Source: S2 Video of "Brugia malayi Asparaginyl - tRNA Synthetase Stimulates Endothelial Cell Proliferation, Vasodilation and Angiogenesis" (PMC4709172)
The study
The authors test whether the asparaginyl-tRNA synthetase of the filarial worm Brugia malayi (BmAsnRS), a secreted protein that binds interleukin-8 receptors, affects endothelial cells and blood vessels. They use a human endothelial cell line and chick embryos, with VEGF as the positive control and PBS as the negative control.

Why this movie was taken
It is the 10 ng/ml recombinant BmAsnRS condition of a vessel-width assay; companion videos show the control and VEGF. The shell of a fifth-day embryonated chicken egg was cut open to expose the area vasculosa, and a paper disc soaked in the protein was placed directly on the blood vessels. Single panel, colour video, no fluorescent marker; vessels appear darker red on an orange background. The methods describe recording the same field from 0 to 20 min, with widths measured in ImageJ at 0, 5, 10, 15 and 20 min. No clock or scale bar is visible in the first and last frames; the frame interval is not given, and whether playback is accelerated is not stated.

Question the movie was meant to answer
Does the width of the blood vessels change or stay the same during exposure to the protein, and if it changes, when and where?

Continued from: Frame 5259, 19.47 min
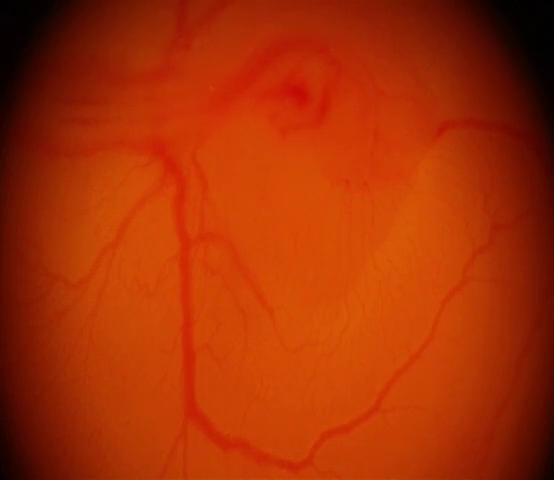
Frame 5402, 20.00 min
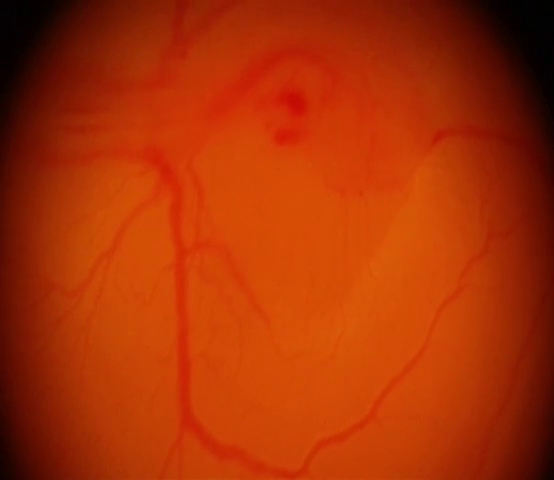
The yolk-sac vessels reach the labelled 20 minutes with no further dilation or constriction in this last interval. The trunk, bend and distal vessel remain continuous. In the final seconds the heart and vessels shift together, so the egg or camera moved. Softer focus probably explains the fainter twigs, so lost perfusion is not shown.

Set against the first minute, the vessels did change gradually. The stretch beyond the bend ends about 10% wider and the more distal vessel about 5% wider, while the trunk's width is essentially unchanged; the blood signal is stronger in all of them, by about 17% in the trunk and 35% beyond the bend. Step-by-step comparison by eye could easily miss this. It is compatible with mild relaxation under BmAsnRS, but also with greater filling or altered membrane tension, so PBS and VEGF embryos must decide.

The heart still fills strongly. The lower chamber grows from a remnant with the limb empty, joins a dense limb, then pales while blood lingers in the limb's distal part, and finally refills with the limb empty. This order fits filling followed by ejection through the limb, though sampling across beats leaves flow direction unproven.

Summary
A day-5 chick heart pumps blood through vitelline vessels in the yolk-sac membrane. Haemoglobin gives the contrast, so the visible width is that of the blood column and its darkness reports how much blood lies in the light path. Both depend on pressure, filling and wall tone.

From 0 to 20 labelled minutes the heart kept beating. Its upper chamber, probably an atrium, stayed filled but was palest when the curved limb was densest; the lower chamber, probably ventricular, emptied and refilled. About every one to three minutes, the chambers and limb overfilled together for several seconds and then recovered, for example at 1.0, 2.4, 5.9, 9.5, 13.0, 14.7 and 18.9 min. Between these bouts the rhythm was regular.

The yolk-sac vessels gradually filled. From about 3–5 min their blood signal rose, reaching a plateau near 13–15 min. The membrane carried the bend about three vessel widths from its starting place. There was no bleeding, pinching or visible pulsing. Fine twigs varied in clarity, largely with focus, so recruitment and sprouting were not shown.

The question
Yes, width changed, but modestly, gradually and in one region. Compared with the first minute, the stretch just beyond the bend was about 4% wider at 8–10 min, 8–9% at 13–16 min and 10% at 18–20 min. The more distal vessel widened later, by about 5%. The trunk narrowed by about 4% near 5 min, regained its width by 10 min and ended within 2% of its start. Blood signal rose even where width did not: by about 17–23% in the trunk and 35–40% beyond the bend. Blur would weaken that signal, and a contrast change alone would not widen the vessel.

This does not show that BmAsnRS caused the change. In the VEGF companion, the main vessel widened only about 4%, with a signal about 10% stronger, and most other vessels changed little. The control field moved and lost focus, and its apparent widths varied by up to about 10% either way, so it gives no clean baseline. A small dilation, greater filling and altered membrane tension all remain possible. Measurements in several stable, focused embryos per condition are needed.

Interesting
1. *The heart repeatedly overfilled.* Both chambers, the limb and the inflow side swelled together, far beyond an ordinary beat, about 15 times. The blood signal of the trunk fell by about 2% on average during bouts, as expected if blood briefly collected in the heart. Intermittent slowing or surges of venous return could cause this. The bouts are clear; their cause, and any link to BmAsnRS, are not. High-speed recording of beat rate before and after adding protein or PBS would test it.

2. *Filling and width changed differently along one vessel.* The trunk darkened without widening, while the next stretch did both. The trunk also lengthened by about 5% as the membrane moved, so stretch may have opposed widening there, or relaxation may have been local. The difference is fairly secure; the cause is unknown. Tracking branch points and diameters with the disc placed on different segments, in humidified eggs, would separate these.

3. *The curved limb holds blood separately from the lower chamber.* The limb can be dense when the lower chamber is nearly empty, yet they sometimes form one band. This could be ventricular ejection into outflow or sequential contraction of a U-shaped ventricle. I am moderately confident they belong to one loop. High-speed imaging with Doppler or optical coherence tomography would resolve flow order and anatomy.

